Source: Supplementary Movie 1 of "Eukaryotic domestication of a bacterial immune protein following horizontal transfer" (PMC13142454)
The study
The authors classify TIR domains across the tree of life and examine TirB, TirC and TirD of the social amoeba Dictyostelium discoideum. In other organisms, some TIR domains assemble into complexes and break down NAD+, which can restrict growth or kill cells.

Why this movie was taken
To follow living amoebae expressing full-length TirC tagged with mNeonGreen (green) from a plasmid. Expression is induced by removing doxycycline. The population is mixed and only a minority of cells have detectable green signal; cells without it serve as neighbours for comparison. Single panel, green merged on brightfield (grey). The printed clock runs 00:00 to 16:00, apparently hours:minutes, over 97 frames (about 10 min apart). Scale bar 10 µm.

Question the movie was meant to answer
How do cells expressing the tagged protein look and behave over time compared with their neighbours, and where is the green signal?

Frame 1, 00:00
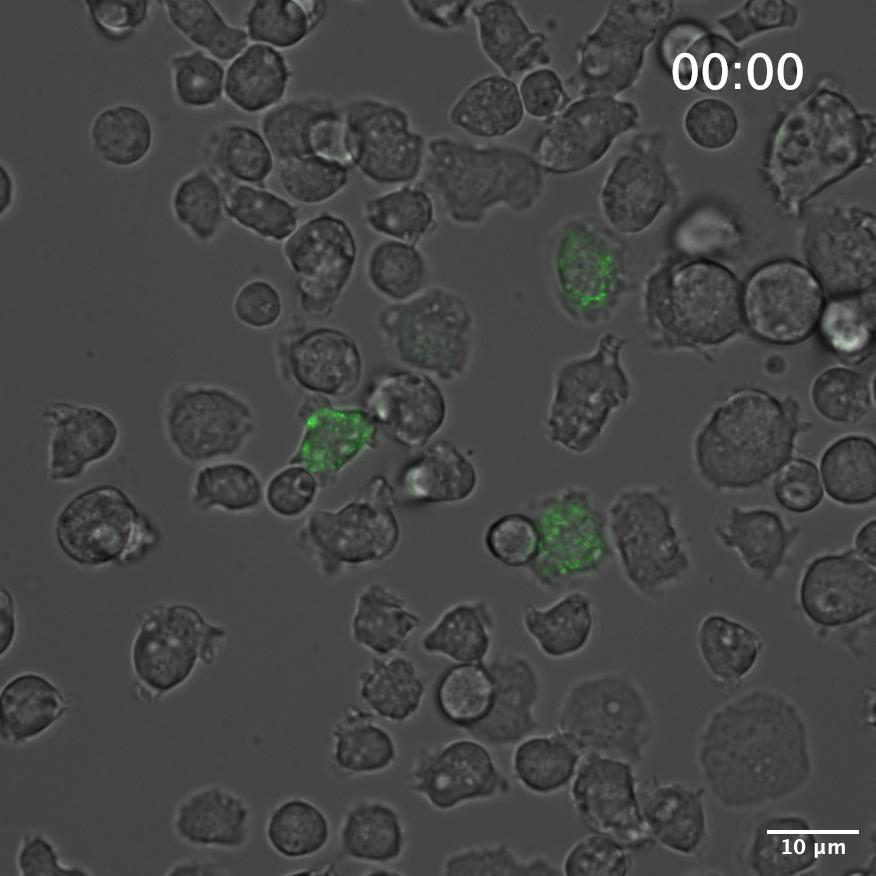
These are Dictyostelium amoebae, single cells that crawl by polymerising actin into pseudopods at the front and contracting myosin at the rear, feed by engulfing bacteria or fluid, and divide repeatedly while food lasts. Here some carry a plasmid whose TirC-mNeonGreen expression turns on when doxycycline is removed, so the fluorescence reports where the tagged protein accumulates. TIR domains elsewhere can assemble into complexes that cleave NAD+, a cofactor needed for energy metabolism. The movie can therefore test whether expressing cells stop moving, stop dividing or die while their neighbours carry on; it does not measure NAD+ itself.

At the start, three cells clearly express TirC, and a fourth perhaps weakly; uneven plasmid copy number or induction probably explains the mixture. In expressing cells the protein forms many puncta and short, linked patches through the cell body, largely missing from the thin peripheral protrusions. That suggests organelle association, perhaps mitochondria, or self-assembly, but without an organelle marker neither is established. These cells remain intact, attached and irregular in outline, much like many unlabelled neighbours, which range from round to ruffled and well spread. TirC has thus accumulated without obvious damage so far; one frame cannot show whether motility is already impaired.

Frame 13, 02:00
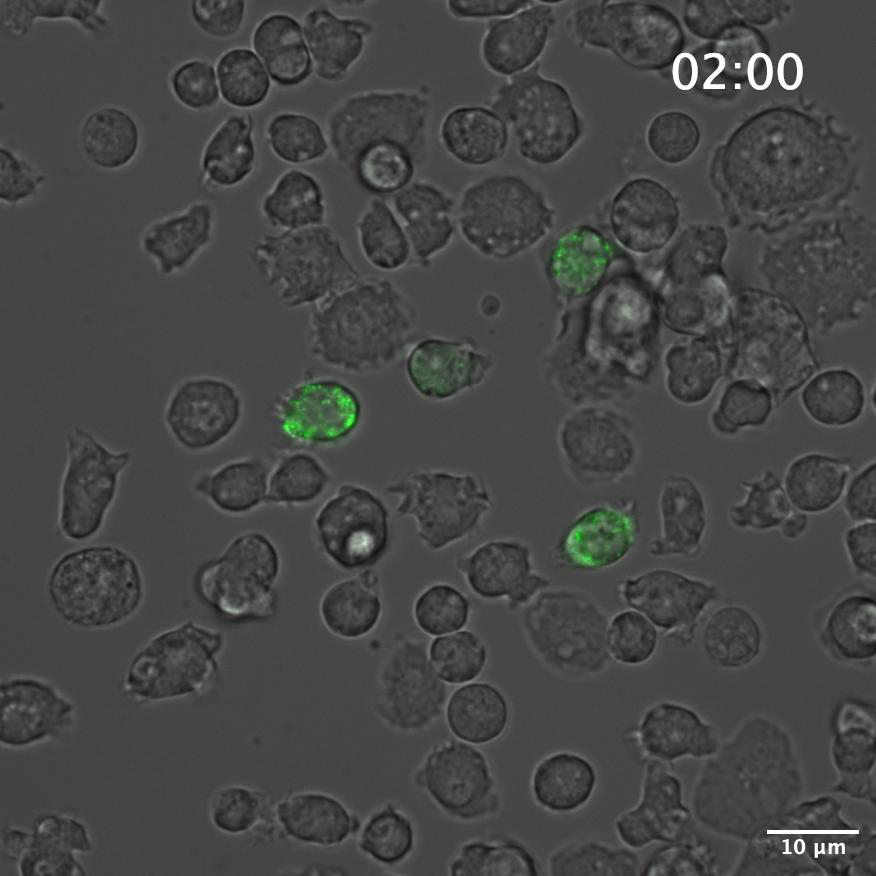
All four expressing cells survive the first two hours with an active cortex. They elongate, constrict and push out lobes, then are rounder again at 02:00. This repeated remodelling needs actomyosin and ATP, so any NAD+ loss caused by TirC has not visibly exhausted their energy supply. Yet each ends within a few micrometres of where it began, and none divides. Most unlabelled neighbours shift just as little between frames, so staying local is not specific to TirC.

The fourth cell does express TirC, but weakly and more diffusely, with few puncta. In the stronger three, puncta persist and move with the cytoplasm into broad lobes, so only the thin fringe excludes them. They also leave rounded gaps, probably vacuoles or the nucleus. This fits organelle-bound or self-assembled protein carried by cytoplasmic flow. The signal looks stronger in compact cells because rounding stacks more cytoplasm in the light path, but the total signal of each strong cell also climbs by about 40–70% in two hours, so TirC is still accumulating.

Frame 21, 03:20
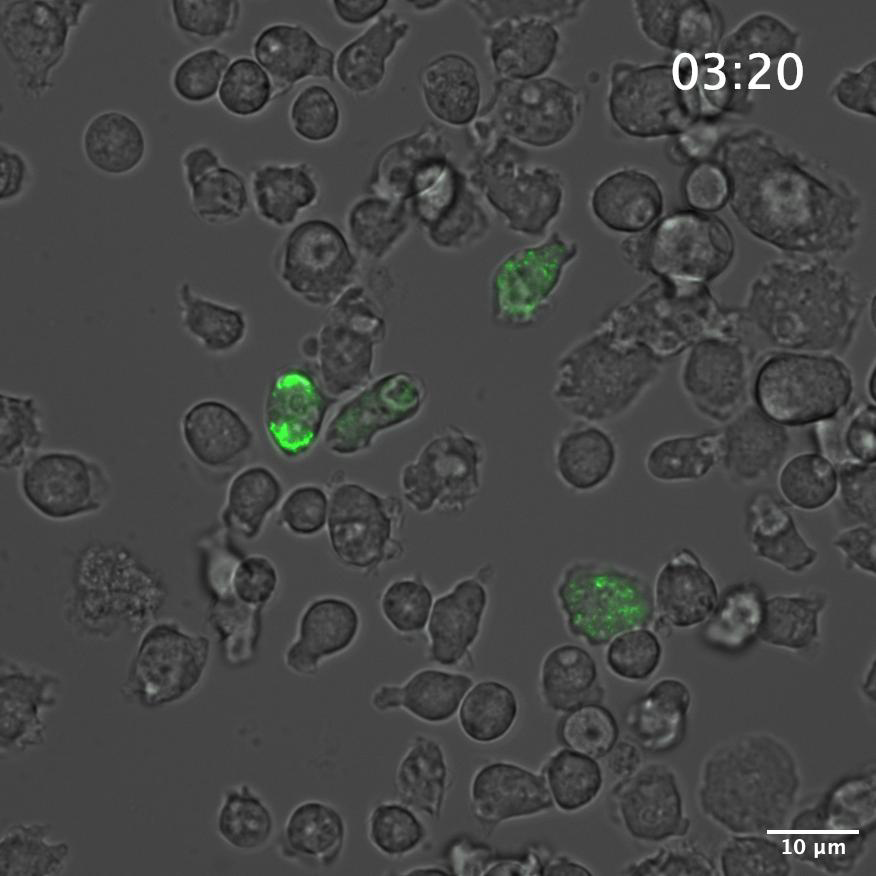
All four expressing cells remain alive and undivided, while an unlabelled neighbour dies. That neighbour is smooth, round and granular through 03:00, then by 03:10 has collapsed into a shapeless granular heap, probably by membrane rupture; death here therefore does not require detectable TirC.

Three expressing cells have shifted by about 6–8 µm, so TirC has not abolished movement. The weakly expressing cell moves furthest, repeatedly extending lobes, flattening by 03:10, then elongating beside the brightest cell. It now holds a large round compartment, probably a macropinosome or other vacuole. The upper cell narrows into two puncta-filled lobes at 02:10 but is one cell again by 02:20, so this was contractile remodelling rather than cytokinesis.

The lower cell spreads by 02:40, scattering its puncta and looking dimmer mainly because its TirC covers a larger area. Over the hours, though, the brightest cell's total signal keeps rising, so accumulation continues beneath these thickness swings.

The brightest cell stays nearly in place. Its TirC gathers into larger patches, first on one side, then at both ends by 03:20. Clustered organelles or protein coalescence could explain this; division is not evident.

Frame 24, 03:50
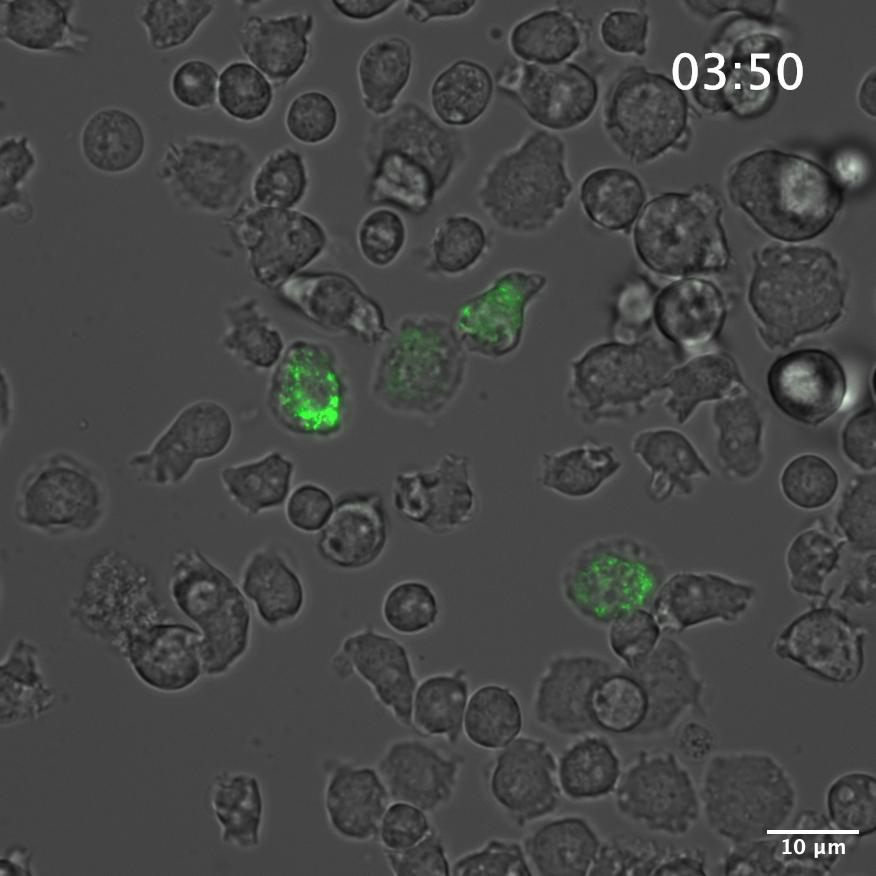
The brightest cell now breaks up its two-ended TirC patches: by 03:40 they have become puncta plus one cluster at its lower end, and by 03:50 puncta surround a central gap, with that cluster remaining. Such rapid loosening favours redistribution of organelles or small assemblies by cytoplasmic flow over irreversible aggregation, and gives no support to division. The blur at 03:30 partly reflects focus. This cell still moves only about 3 µm.

The weakly expressing cell presses against it at 03:30, then elongates away, carrying large vacuoles, and flattens into a dim disc about 7 µm from its start. Spreading thins its cytoplasm, so the dimming need not mean TirC loss. The upper cell stays put until 03:40, then travels about 6 µm in ten minutes, trailing a narrow rear, so strong punctate expression still permits polarised crawling.

All four survive undivided. Several small, round unlabelled cells barely move, so inactivity here is not specific to TirC. By 03:40 an unlabelled amoeba presses against the granular remains of the collapsed cell, perhaps starting to engulf them.

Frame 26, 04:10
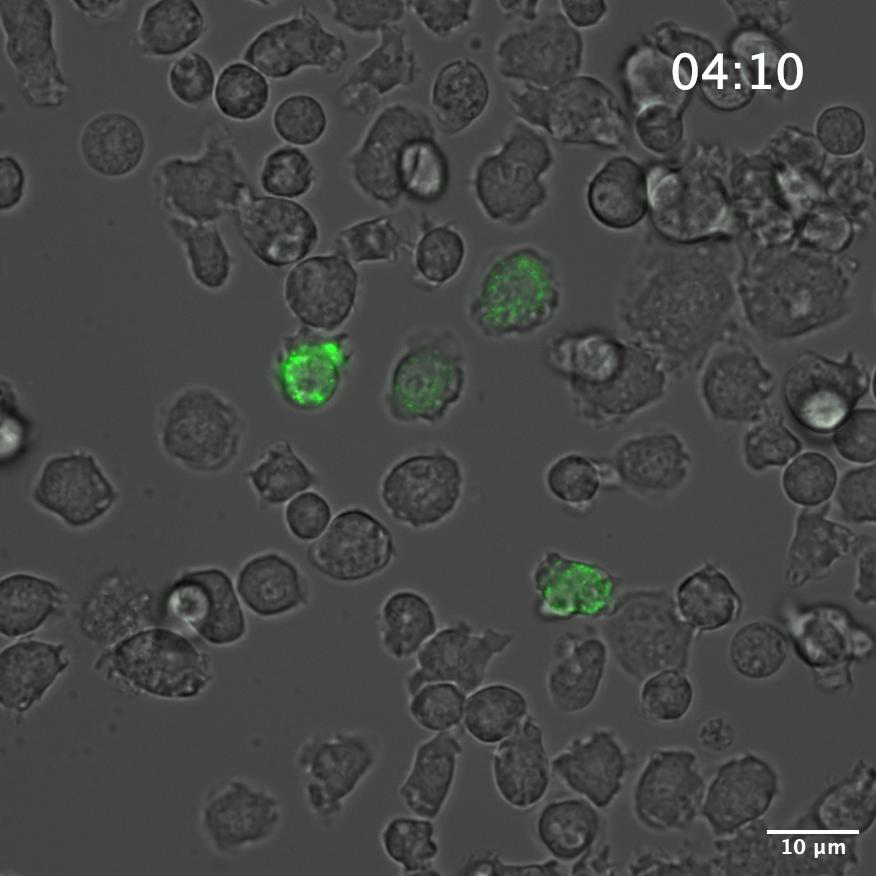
The expressing cells keep cycling between stretching, spreading and contraction, so their actomyosin cortex still works. The brightest cell stretches to about 12 µm at 04:00, with TirC massed at its lower end and a smaller patch at the end touching the weak cell. By 04:10 it is one compact cell again. TirC now rings a central gap, probably the nucleus or a vacuole, with a cluster on the upper side. This again fits mobile organelles or assemblies, not fixed aggregates or division, and the cell has shifted only about 2 µm.

The lower cell spreads, then contracts and moves about 5 µm in ten minutes, its puncta crowding around rounded gaps. The upper cell loses its narrow rear and broadens, so its polarity was brief. The weak cell brightens while rounded and dims as it spreads, again consistent with changing thickness.

Unlabelled amoebae crowd against the granular remains of the cell that collapsed by 03:10, probably engulfing pieces of it. Cells without detectable TirC thus die in this field, so any later loss of expressing cells must be weighed against background death.

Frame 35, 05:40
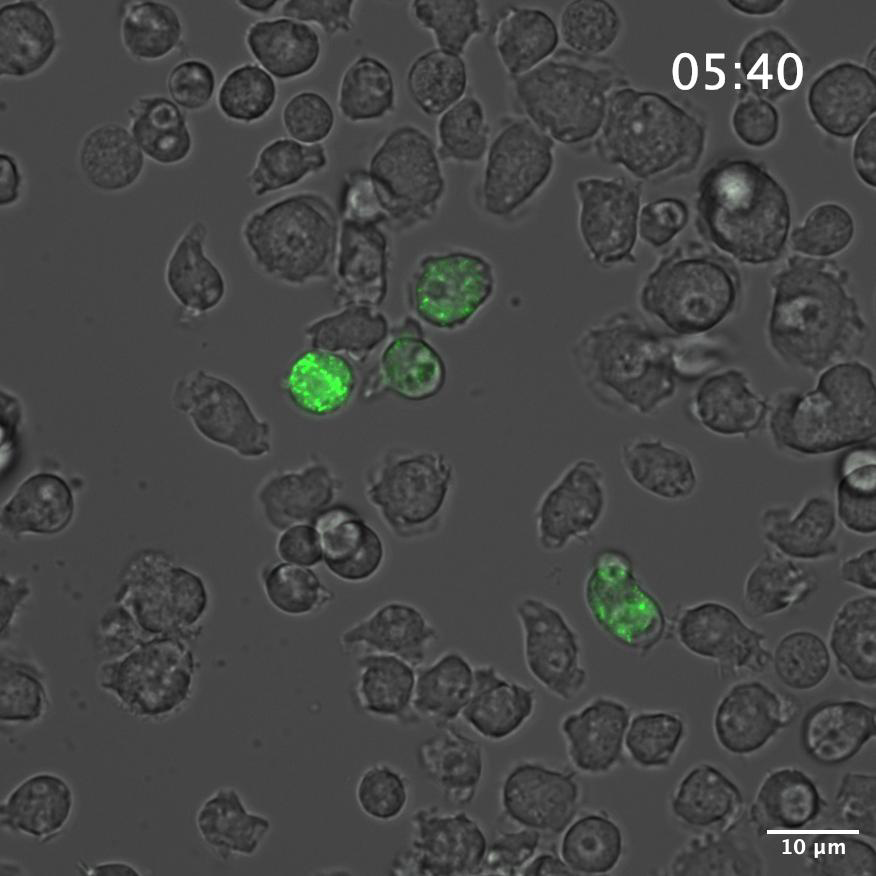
The brightest cell has stopped remodelling while the other expressing cells continue. It extends a TirC-filled tail at 04:20, withdraws it, and is smooth and round whenever seen from 04:40 to 05:40, moving about 3–4 µm net. Puncta now fill it and hide the earlier central gap, partly because cytoplasm piles up in a rounded cell. Its total signal has also risen, by about a fifth since 04:10 and to roughly three times its starting level, so TirC has accumulated too. An hour is long for mitotic rounding, and no furrow appears. Weaker adhesion, stress or TirC-linked energy loss could explain it, but it keeps its signal and a sharp edge, so death is not shown. Some unlabelled cells also stay round.

The upper cell stretches, spreads and drifts about 7 µm. The lower cell spreads, ruffles, then elongates with a round compartment at one end, perhaps from fluid uptake. The weak cell stretches against an unlabelled neighbour, then rounds; its diffuse TirC outlines large vacuoles. The contrast suggests a dose effect, but rests on one cell.

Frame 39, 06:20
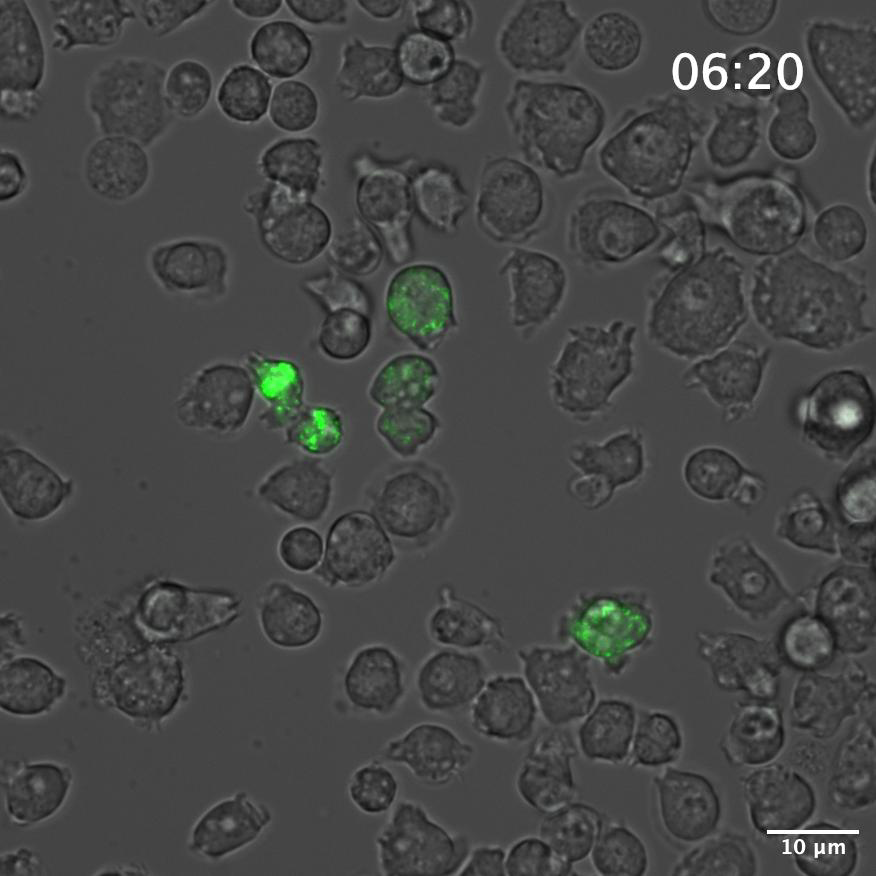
The brightest cell appears to be dividing. It stays round and packed with TirC puncta through 06:00, is drawn into two lobes joined by a waist at 06:10, and by 06:20 forms two bodies, each with its own outline and ruffled edges, perhaps still linked by a thin bridge. Furrowing within about 20 minutes fits cytokinesis, in which myosin II narrows the equator while the daughters crawl apart. Without a nuclear marker, a temporary constriction or traction-driven tearing remains possible. Both halves carry TirC, denser in the upper one.

This weakens the earlier suggestion that rounding reflected failing energy: high TirC has not abolished contraction. Rounding of over an hour still far exceeds normal Dictyostelium mitosis, so delayed mitosis or an unrelated pause is possible.

The weak cell also pinches into two TirC-containing lobes at 06:20, but it has reshaped before. The upper cell stretches, then rounds; the lower one spreads, scattering its puncta, then contracts.

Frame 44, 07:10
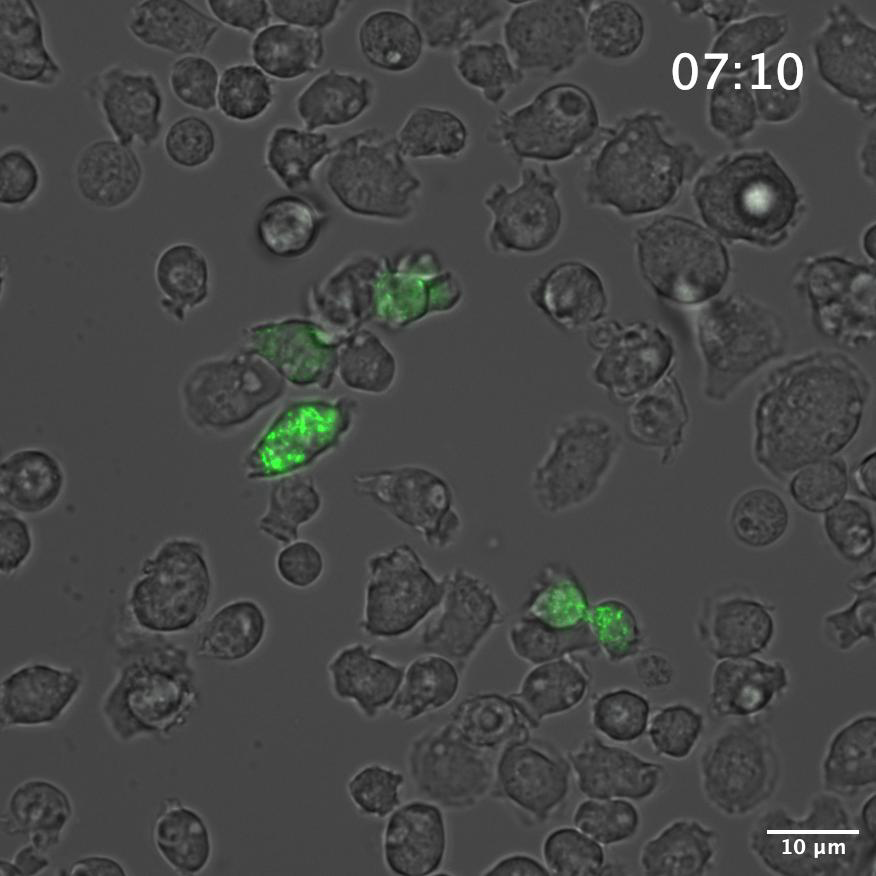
The brightest cell did not complete division: its two halves are still joined at 06:30, merge into one lumpy body by 06:40, and remain a single cell that elongates to about 13 µm by 07:10. That corrects the previous note. Either the furrow regressed, which would leave a binucleate cell, or this was only a deep cortical constriction; without a nuclear marker they cannot be separated. Its TirC is again dispersed puncta, and it clearly remodels again, so the long rounding was reversible rather than a step toward death.

The lower cell now follows a similar course. It is smooth and round from 06:30 to 07:00, its puncta evenly scattered, then by 07:10 forms two TirC-containing bodies joined by a narrow neck. Rounding followed by rapid pinching fits mitosis and cytokinesis, but the brightest cell shows that such a waist can reverse.

The weak cell also reunites by 06:30, then stretches and spreads. The upper cell alternates between flattening and contracting, now with a side lobe. All four survive.

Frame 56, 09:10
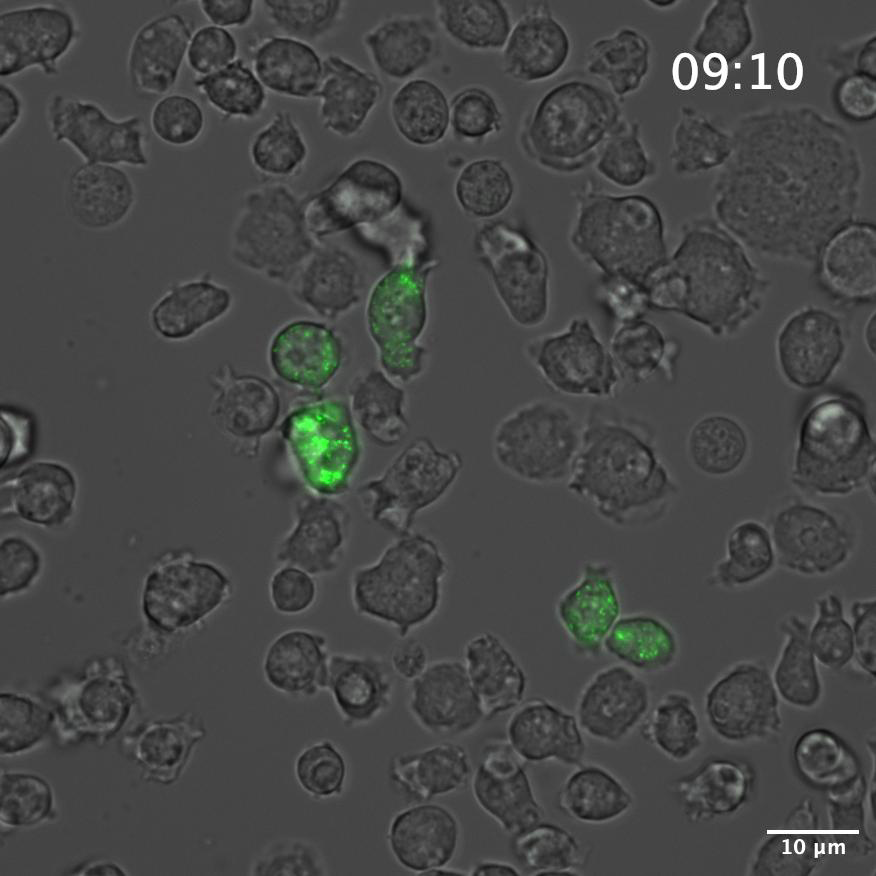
The lower expressing cell has completed division, the first clear case here. Its two TirC-containing halves are about 13 µm apart by 07:30 with no visible bridge, come back into contact by 07:40, and keep separate outlines through 09:10, even when pressed together at 08:40 and 08:50. Unlike the brightest cell's reversible waist, this constriction ended in abscission, so TirC at this level permits cytokinesis. Both daughters carry puncta and nearly equal shares of the total signal, about 53% and 47%, as expected if the organelles or assemblies bearing TirC are partitioned with the cytoplasm. They remain active but stay close together.

The brightest cell is still single. It turns from elongated to triangular to compact while shifting only about 3 µm; its puncta gather into patches around a gap by 09:10. A dose-dependent block to division is possible, but one cell cannot establish it.

The weak cell now shows distinct puncta, most clearly from 08:10. Its total signal has at least doubled since about 03:00, so accumulating TirC probably contributes, though focus may too. The upper cell alternately spreads, rounds and stretches. No expressing cell has died.

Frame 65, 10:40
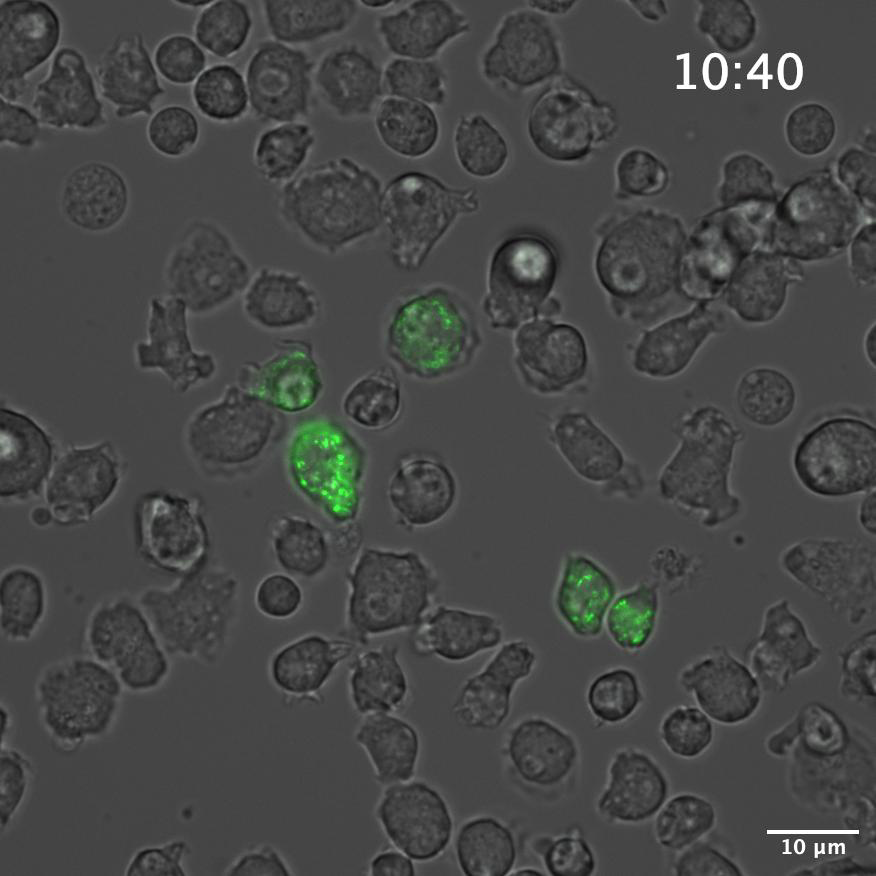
All five expressing cells survive and keep remodelling, with no new division, but they travel little. Over 90 minutes each shifts only about 2–4 µm. Unlabelled cells do much the same: in this interval their typical ten-minute step is about 1.3 µm, against about 1.6 µm for expressing cells. Staying local is therefore a property of this crowded population rather than evidence that TirC slows migration.

The brightest cell disperses its TirC patches into separate puncta by 10:10, surrounds a gap with them at 10:20, then tapers and crowds many into its narrow end. Such reversibility again favours mobile organelles or small assemblies.

The weak cell, just above it, is round or oval until 09:40, then at 09:50 is ruffled around a round compartment and at 10:00 has TirC pushed toward one end beside a clear, refractile region, perhaps a large vacuole or a thick lobe. TirC fills the cell again by 10:20 and rings a round compartment at 10:40; whether it lies on that membrane or in cytoplasm squeezed around it is unresolved. The upper-right expressing cell spreads, contracts and spreads again, its ruffled rim lacking puncta. The daughters remain paired but separate, supporting completed division.

